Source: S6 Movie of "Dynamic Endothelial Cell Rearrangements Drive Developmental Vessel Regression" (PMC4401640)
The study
The authors use mouse retina and zebrafish embryos to study how endothelial cells behave while young blood vessel networks are remodelled. One measure is axial polarity: the direction from an endothelial cell's nucleus to its Golgi apparatus.

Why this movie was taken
To follow axial polarity live in the intersegmental vessels of a zebrafish embryo, which lie between the aorta and the dorsolateral anastomotic vessel. The embryo is Tg(fli1a:eGFP), which labels endothelial cells (shown in red), and was injected at the one-cell stage with pTol2:fli1ep:mCherry-GM130, which labels the Golgi (shown in green). Golgi expression is transient, so not every cell need carry it. There is no separate nuclear marker. Single view, confocal time-lapse, 72 frames; the stated interval is 10 min. Embryos were screened at about 30 h post-fertilization, but the age at the first frame is not given. No clock, labels or scale bar are visible in the first and last frames.

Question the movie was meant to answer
Where does the Golgi lie within endothelial cells of the intersegmental vessels, does this change over time, and is it related to the state of the lumen or to blood flow?

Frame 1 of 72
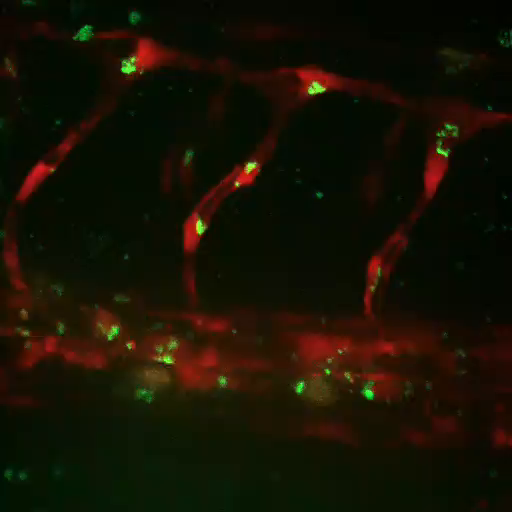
The intersegmental vessels are young endothelial tubes that sprout from the aorta, climb between the somites and join neighbours dorsally to form the anastomotic vessel. Their cells must then open a continuous lumen before blood can pass. The Golgi helps direct membrane and protein delivery, and in migrating endothelial cells it often lies ahead of the nucleus. In other vessels under flow, it commonly lies upstream of the nucleus. In an intersegmental vessel carrying blood from the aorta, an upstream Golgi would be ventral, whereas the original sprouting direction is dorsal, so the movie can separate these two cues.

Three vessels already span from the aortic region to a connected dorsal vessel, so sprouting is largely complete. Lumen formation looks uneven: paired eGFP-rich walls flank a dark core in parts of the middle and right vessels, while other stretches are thin with no resolvable cavity. Flow cannot be judged from this frame.

Taking the thick, eGFP-rich swellings as probable nuclear positions, GM130 lies dorsal to the nucleus in the upper cell of the right vessel, spread in fragments, and toward the dorsal end of the upper cell in the middle vessel. The lower cells carry it more to the side, and two cells at the dorsal junctions carry it ventrally. Polarity is therefore mixed, with a dorsal bias in some vessel cells.

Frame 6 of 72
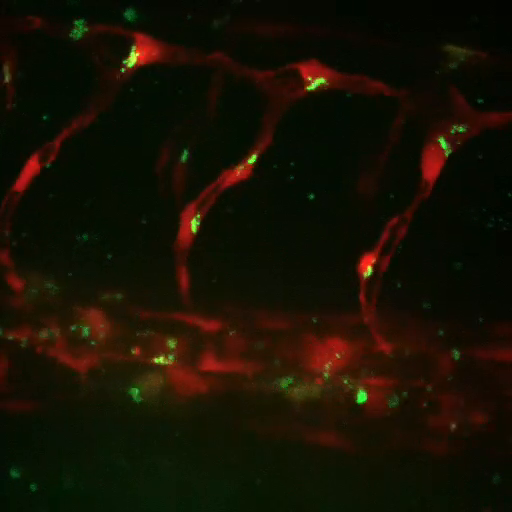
The right vessel is extending its lumen toward the aorta. Over about 50 min, the dark core between its eGFP-rich walls comes to run past the lower cell and about halfway from that cell to the vessel's root; below this the vessel is still a thin cord with no resolvable cavity. The cell's thick body shortens and bulges outward, probably because its cytoplasm is being drawn into a thin wall around the opening tube, although rounding before division could look similar at first. Its GM130 gathers from a strip along the vessel into a compact cluster at the ventral, lumen-facing side of the probable nucleus.

The other cells do not follow this shift. The upper cells of the middle and right vessels keep their Golgi dorsal, while the middle vessel's lower cell keeps it beside the lumen. Fragments rearrange between frames, so small displacements are not repolarization. Cavities also look clearer at the left and middle dorsal junctions. One cell's ventral shift accompanies local lumen opening, but a link to flow remains untested because no blood movement is resolved.

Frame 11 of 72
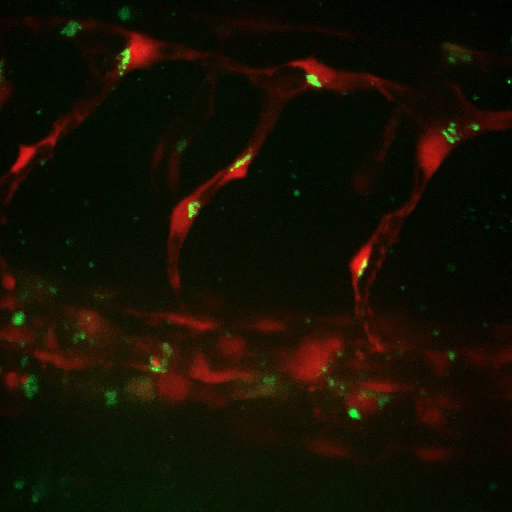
The vessels continue to hollow out, with the left one changing most clearly. Its solid spindle becomes a small angular body pressed to one side, and paired eGFP-rich walls now extend above and below it. A cavity has probably opened past this cell's nucleus, but the cell shows no clear GM130, so its polarity cannot be scored. The middle vessel widens near its dorsal junction and develops a fainter core below its lower cell, perhaps as its lumen extends toward the aorta. In the right vessel, an eGFP-rich node closes the lumen below the lower cell for about 20-30 min, and then small spaces appear through it toward the root, so this lumen is advancing in separate pieces.

The Golgi does not follow one shared direction. In the middle vessel's lower cell it moves from beside the probable nucleus to its dorsal end, while in the upper cell it stretches alongside the nucleus. The right vessel's lower cell flattens without dividing, which weakens the pre-division reading, and within the last 10 min its compact ventral Golgi becomes a lateral strip along the lumen. The ventral shift noted earlier was therefore not a stable reversal. So far, an open lumen alone does not impose ventral polarity; flow remains unresolved.

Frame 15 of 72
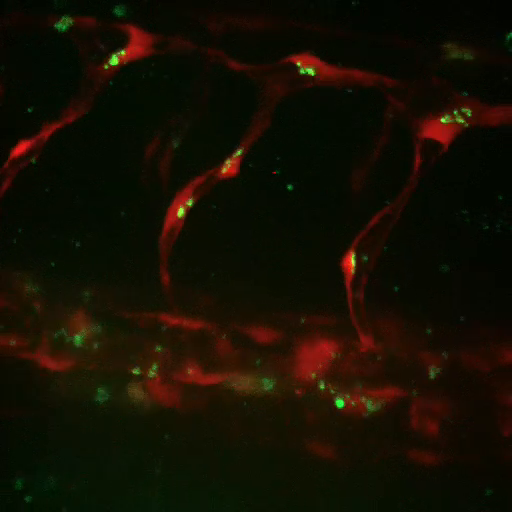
The right vessel is joining its lumen to the dorsal junction. A small cavity sits under its upper cell for about 30 min. Within the last 10 min the cell body shortens and shifts dorsally, and its ventral edge becomes concave over a wider gap framed by thin eGFP-rich walls. Probably the cavity has expanded and pushed the cell's bulk aside, or the cell is migrating into the anastomotic vessel. GM130 was already dorsal before this shift and remains so, which fits a Golgi ahead of a moving nucleus, but this is one cell and one late step.

Lower in the same vessel, the cavity is now broad and smooth-walled and has extended ventrally until its paired walls come close to the root, yet the flattened cell keeps its Golgi as a strip beside the lumen. A narrow neck still separates this cavity from the gap above. In the middle vessel's lower cell, GM130 breaks into two clusters over the elongating body, so the dorsal position noted earlier has not held. The two left-hand junction cells keep theirs ventral. Lumen opening still brings no shared ventral turn, and blood flow remains unresolved.

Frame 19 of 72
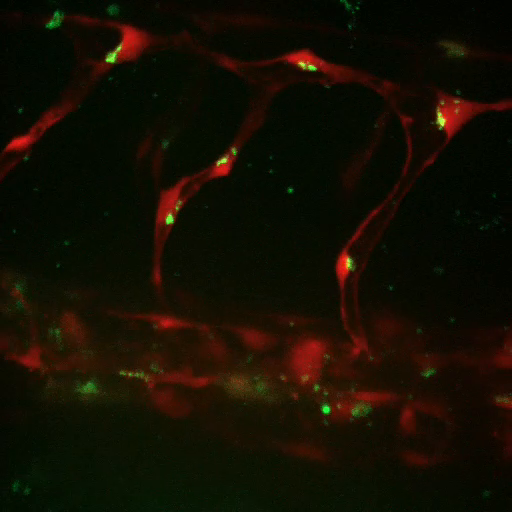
The right vessel has now opened a broad junction with the dorsal vessel. Its upper cell withdraws along the anastomotic vessel, leaving two thin eGFP-rich walls around a gap that joins the cavity below, so the lumen looks continuous from the junction almost to the aortic root. The root still pinches to a point, so its connection to the aorta is uncertain.

During this withdrawal, most of the upper cell's GM130 moves stepwise over about 30 min from the dorsal side of the probable nucleus to the side facing the lumen, leaving a few fragments dorsally. It now trails the moving cell body, which weakens my earlier reading of a Golgi leading the nucleus.

In the middle vessel, the core that already lay between the two cells widens just above the lower cell and presses its bulk to one wall, while its larger GM130 cluster settles ventrally. The upper cell stays dorsal. Several Golgi now face a cavity, so lumen-facing may describe some "ventral" cells better; a luminal Golgi has been reported during lumen formation in these vessels' cell type (PMC4895482). Flow could contribute, but it is not visible.

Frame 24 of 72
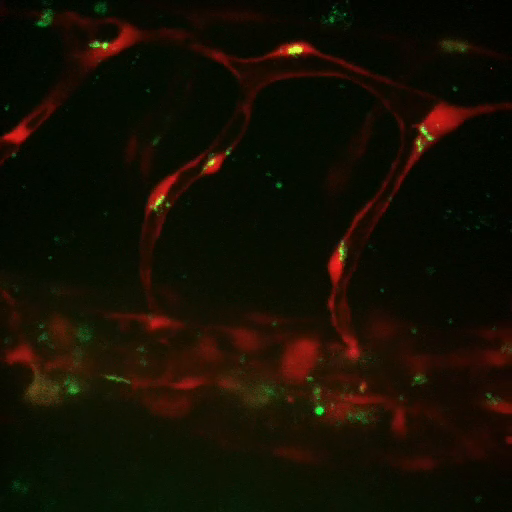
The middle vessel is joining its separate cavities into one tube. Over about 50 min, paired eGFP-rich walls resolve above its upper cell and below its lower cell, and both cell bodies flatten to one side. The cavity also broadens through the dorsal vessel toward the right junction, although a pinch remains just below the middle junction. The right vessel does not change evenly: the tube above its lower cell thins slightly while the neck below its mouth widens, and the core below the lower cell fades for about 20 min before it is clear again. Its lumen is therefore connected but probably not yet held open by steady pressure.

Within the right vessel, the two Golgi move in opposite directions. The upper cell's GM130 descends to the ventral side of the probable nucleus, at the vessel's mouth, while the lower cell's strip climbs from beside its nucleus to the dorsal end during the last 20–30 min. Cells along one apparently open lumen therefore do not yet share an axis, which argues against a dominant flow cue here. In the middle vessel, the upper cell's Golgi spreads along its luminal face, weakening its dorsal bias, and the lower cell's stays lumen-facing and slightly ventral. Flow remains unresolved.

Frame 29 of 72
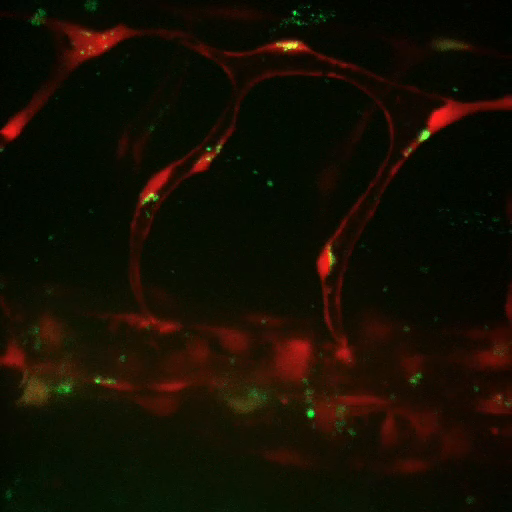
The junction cell at the top of the left vessel is probably entering mitosis. Its GM130 lies as a strip beside a cavity until, within the last 10 min, it breaks into puncta scattered across a fuller, angular body, and the cavity is no longer visible. Golgi dispersal is typical of dividing cells, but no daughters are seen yet, and a focus shift could hide the cavity. Below it, the left vessel loses its small oval cavity earlier, so young lumens here can close again.

The middle vessel moves the other way: the pinch below its junction opens into a narrow channel, probably linking it to the dorsal lumen. Its two cells now point apart, as the upper cell's Golgi gathers at its dorsal end, restoring the bias I had thought weakened, while the lower cell's moves clearly ventral. In the right vessel, the upper cell's stays ventral and compacts, but the lower cell's slips from the dorsal end back to a lumen-facing strip. Connected lumens still do not align polarity; flow remains unresolved.

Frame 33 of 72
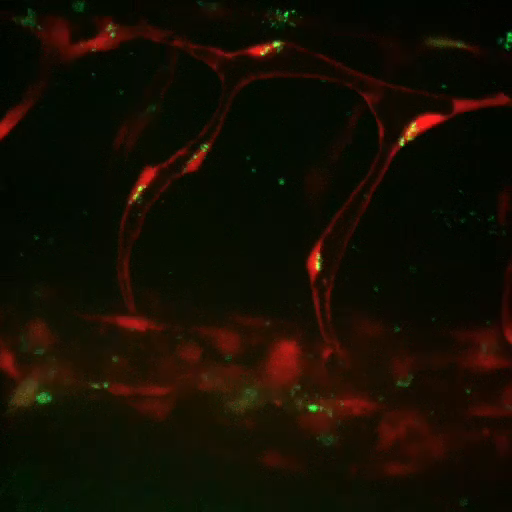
The junction cell at the top of the left vessel has divided, confirming the mitosis suspected earlier. Within 20 min of its Golgi scattering, two bodies separate along the dorsal vessel, and the daughter nearer the middle vessel soon regathers its GM130 puncta into a cluster at its dorsal edge. Its sister shows little GM130, so their polarity cannot be compared. Golgi reassembly lets polarity be set anew here.

At the right junction, the lumen pushes past the upper cell into the dorsal vessel: a small notch enlarges over 30–40 min, and the cell flattens onto the outer wall, its bulk settling closer to its ventral Golgi. In the dorsal vessel, another cell's body sits slightly nearer the middle junction in the last 10–20 min, with most of its GM130 at the opposite end. The offset is small and recent, so it need not mean migration.

The middle vessel's two Golgi still point apart, and the right vessel's lower one stays lumen-facing. The middle vessel's paired walls now reach close to the aorta, but neither an open root nor flow is established.

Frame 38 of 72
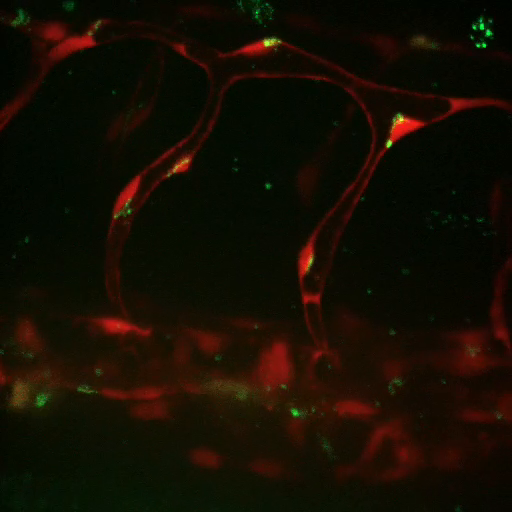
The right vessel's lower lumen is now interrupted by a bridge of endothelial cytoplasm. Paired walls with a dark core had been resolved here for more than an hour when a thick eGFP-rich plug appears about 20 min into the interval. The plug then shifts dorsally and thins to a narrow septum as the spaces on either side widen. Because it forms in a lumen that was already open, a local collapse that is reopening is more likely than two first-formed cavities meeting. Lumens made within single cells are known to collapse easily when local pressure drops (PMC4610218), but cell outlines are not resolved here. While it spans the tube, the plug probably blocks through-flow.

The middle vessel's two Golgi now agree. The lower cell's GM130 gathers at its ventral end, and the upper cell's, long dorsal, shifts along the luminal face to the ventral side in the last 10–20 min. This fits an upstream cue if aortic blood has entered, but the upper cell's shift is recent and flow is unseen.

In the right vessel, the upper cell's Golgi splits into two clusters facing the mouth; the lower cell's stays lumen-facing. A cavity also opens toward the left junction, with the daughter's GM130 beside it.

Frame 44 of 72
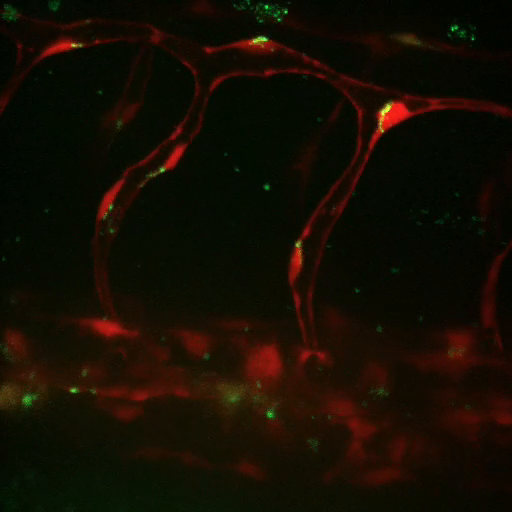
The right vessel reopens its lower lumen: the endothelial septum is gone within 10 min, leaving only a small thickening on the wall. This fits a local collapse that has reinflated, since the same stretch was hollow before the plug formed. Beyond the upper cell, the dorsal lumen narrows as that cell's body bulges, then continues as a slender channel into the neighbouring segment. At the left junction, cavities widen and a cell flattens onto the ventral wall, though a pinch remains before the middle junction.

Polarity still differs between the two vessels. In the middle vessel, the upper cell's body shifts dorsally while its GM130 draws out into a long ventral strip, so the recent ventral turn has held for an hour; the lower cell's stays ventral as loose puncta. In the right vessel, the lower cell's GM130 climbs over about 40 min from the luminal side to the dorsal end, while the upper cell's two clusters join into an arc facing the junction. Restored lumen continuity therefore does not align these cells. Aortic flow could explain the middle pair, but remains unseen.

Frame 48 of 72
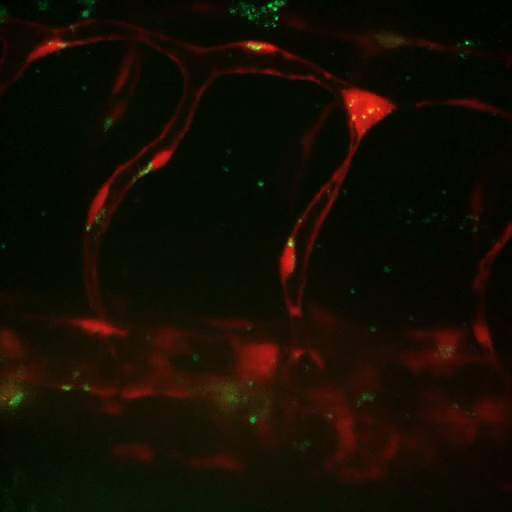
The upper cell at the right junction is probably entering mitosis. Over about 30 min its GM130 arc breaks up, first into patches around the body and then into scattered puncta. The cell also swells, and within the last 10 min it fills the junction, where a cavity had been open. No daughters are visible yet. Its axis cannot be scored while the Golgi is dispersed.

The right vessel's lumen is closing around this event. The channel into the neighbouring segment becomes a blunt-ended cavity and then disappears. The walls meet just below the junction, and the root pinches shut, leaving an enclosed cavity beside the lower cell, which probably excludes through-flow for now. That cell keeps its Golgi dorsal.

The middle vessel stays open, and both its cells keep a ventral Golgi, with the upper cell's strip compacting toward the probable nucleus. Its ventral turn has now lasted over 90 min. The contrast would fit an upstream cue acting only in the continuous tube, but it rests on three cells and flow is still unseen.

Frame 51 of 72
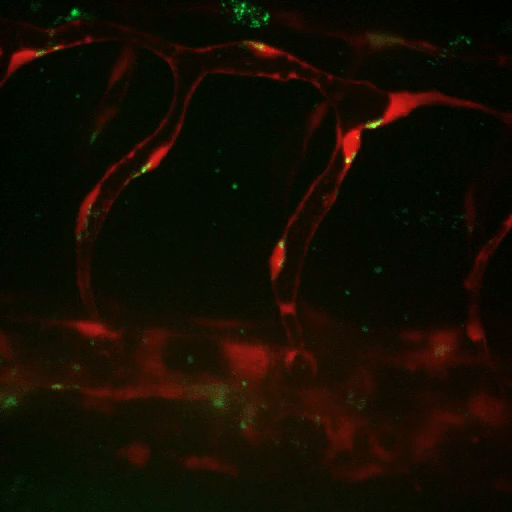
The upper cell of the right vessel has divided, confirming the suspected mitosis. Within 10 min it becomes two rounded daughters, one in the dorsal vessel and one in the vessel's mouth. Their GM130 puncta regather over the next 10–20 min, into a strip facing the junction in the dorsal daughter and a ventral cluster in its sister. As the dorsal daughter moves away along the dorsal vessel, its Golgi trails. Both axes would point upstream if aortic blood rose here, but they form before through-flow is established, so division geometry or migration could also set them.

The lumen recovers as the daughters flatten. Just below the mouth, the tube becomes nearly half as wide again as before the mitosis, and a large cavity reopens at the junction, but only a narrow passage remains beside the ventral daughter. Paired walls now approach the aorta below an eGFP-rich septum at the root, which probably still blocks inflow.

The lower cell's Golgi remains largely dorsal despite this widening, whereas the middle vessel's upper cell holds its ventral axis and the lower cell's puncta spread along the lumen. In the dorsal vessel, the cell between the two junctions creeps toward the right one, and its GM130 now lies at the end facing the middle junction, so it too trails. Flow is still unseen.

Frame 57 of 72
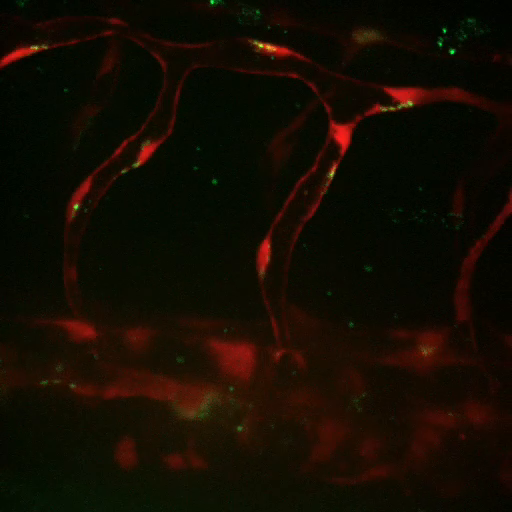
The right vessel's lower cell is turning its axis toward the aorta as the tube opens at its root. Its GM130 stays dorsal for about 20 min, leaves that end within the next 10 min, and then lies along the luminal side and at the ventral end of the probable nucleus. The cell body itself stays in place, so the axis reverses without migration. The root septum loosens and disappears over the same 20–30 min, leaving paired eGFP-rich walls down to the aortic region by about 50 min. The turn and the clearing are too close in time, at this sampling and with two slightly defocused frames between them, to say which came first.

The ventral daughter's body moves up into the vessel's mouth and now bridges it, while its Golgi stays behind as a ventral string. This widens its nucleus-Golgi separation and probably impedes through-flow. The dorsal daughter's Golgi spreads back beneath its body.

In the middle vessel, the lower cell's puncta compact ventrally and the upper cell stays mostly ventral. All four scored cells within the two vessels now lean ventrally. This fits an upstream cue better than before, but pressure or migration could contribute, and flow is still unseen.

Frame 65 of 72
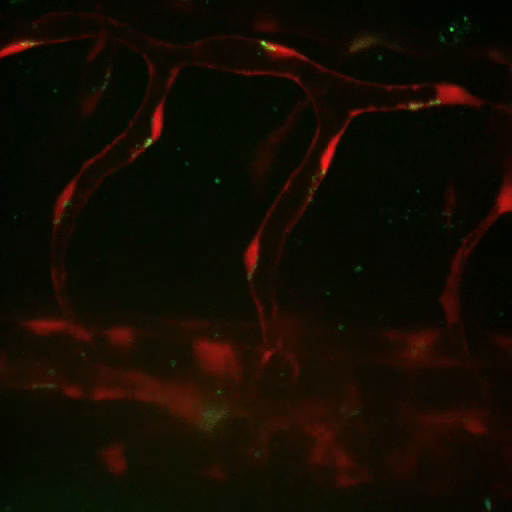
The right vessel clears its obstructed mouth, and its cells keep the ventral Golgi axis. Within 10 min the ventral daughter withdraws from the bridge to one wall, leaving a thin strand across the tube that is soon gone. Over the next hour it flattens and slides toward its GM130 string, so the body now follows the Golgi ventrally. The lumen looks continuous from near the aorta into the dorsal vessel, where it lengthens behind the retreating dorsal daughter. That cell still appears to plug the far end, its Golgi trailing toward the junction.

In the middle vessel, the upper cell moves dorsally and elongates, with its GM130 gathered at the ventral end. The lower cells of both vessels keep ventral or ventral-luminal Golgi. Thus the shared axis has lasted about 80 min while two cells move in opposite directions, so migration direction alone does not explain it. This strengthens the case for a sustained upstream cue, probably aortic flow, though pressure remains possible and blood movement is unseen.

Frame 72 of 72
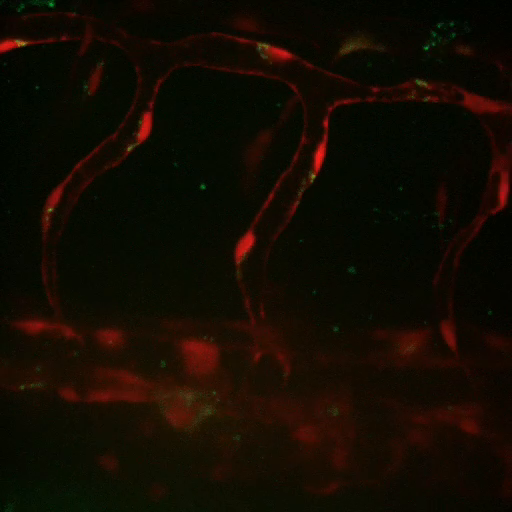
The vessels keep an aorta-facing Golgi axis while the lumen spreads into the next intersegmental vessel. All four scored cells in the middle and right vessels hold GM130 ventrally or ventral-luminally, so this alignment has lasted about 150 min.

The dorsal daughter that plugged the far end flattens onto the outer wall within 20 min, opening a passage, then bulges across the tube again at about 50 min. Its body moves on to the next junction while GM130 lags on both walls, among thin eGFP-rich strands, so this Golgi still trails toward the right vessel.

Over the last 20–30 min the next vessel turns from a thick cord into paired walls, as one cell body settles at its root and another flattens above. Its cells lack clear GM130, so their polarity cannot be scored.

Overall, polarity begins mixed and labile and stabilizes ventrally once lumens are continuous. That fits alignment against aortic flow, but blood movement was never seen, so the link is inferred.

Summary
Endothelial cells turn sprouted cords into tubes by flattening around cavities that enlarge and join, and their Golgi axis is reset as the network matures. At the start, the intersegmental vessels are already connected dorsally but unevenly hollow, and polarity is mixed with some dorsal bias. By 3 h the right vessel has a broad cavity, and by about 5 h 20 min the middle vessel is nearly continuous. Continuity is unstable: a plug closes the open right lumen between about 5 h 40 min and 6 h 10 min, and a dividing cell fills its junction near 7 h 50 min, leaving two daughters by 8 h, after which the tube becomes wider than before. GM130 stays labile meanwhile, climbing, descending or spreading along the lumen. The middle vessel's two cells turn ventral by about 6 h 10 min and largely remain so. The right vessel's lower cell follows by 9 h 20 min, without moving its body, as its root opens. All four scored cells then stay ventral or ventral-luminal until 11 h 50 min, while the lumen extends into the next vessel.

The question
Partly answered. The Golgi begins dorsal or lateral in the vessel cells (frame 1), takes several positions during lumen opening (frames 19 and 33), and ends on the aortic side of the nucleus (frames 57–72). The change over time is clear, though only four cells are scored and nuclei are inferred from eGFP swellings. An open lumen is not sufficient, because cells along one cavity pointed oppositely (frame 24); stable alignment accompanies longer-lasting continuity. If aortic blood rises through these vessels, the final axis points upstream. Other work found Golgi upstream of the nucleus in both arterial and venous intersegmental vessels (PMC6294260) and loss of this polarity when flow was stopped (PMC4895482). Here, frames 10 min apart cannot resolve blood movement or its direction, and the connection to the aorta is unclear. Bright objects appear for single frames among the axial vessels (frames 26 and 31), but no moving cell is resolved inside an intersegmental lumen. Flow therefore remains an inference.

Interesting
1. Division couples Golgi resetting to lumen closure. GM130 scatters, the cell fills the junction, and the daughters regain a clear axis within 10–20 min of separating (frames 44–51). In zebrafish, mitosis displaces the lumen of single-cell tubes but not of multicellular ones (PMC4610218), so this stretch was perhaps lined by one cell. The sequence is fairly certain; what sets the new axis is not. Image a nuclear marker, junctions and flowing blood cells, and compare divisions with and without heartbeat.

2. Cytoplasm transiently crosses open tubes, as a septum in the lower right vessel (frame 38) and a bridge at its mouth (frame 57). The septum formed in a lumen already open for over an hour, so local collapse is the likelier cause; the bridge is a daughter cell's body. I am moderately sure both interrupt the lumen. Junction and apical membrane markers with intravascular dye would test this.

3. Golgi direction and body movement can separate. The middle vessel's upper cell moves dorsally with its Golgi ventral, and a dorsal-vessel cell's Golgi switches from the end facing the right junction to the end facing the middle one as its body creeps toward the right (frames 33, 51 and 72). The axis may report local flow rather than travel, but this is speculative. Track nuclei against mapped flow, then stop the heart reversibly.

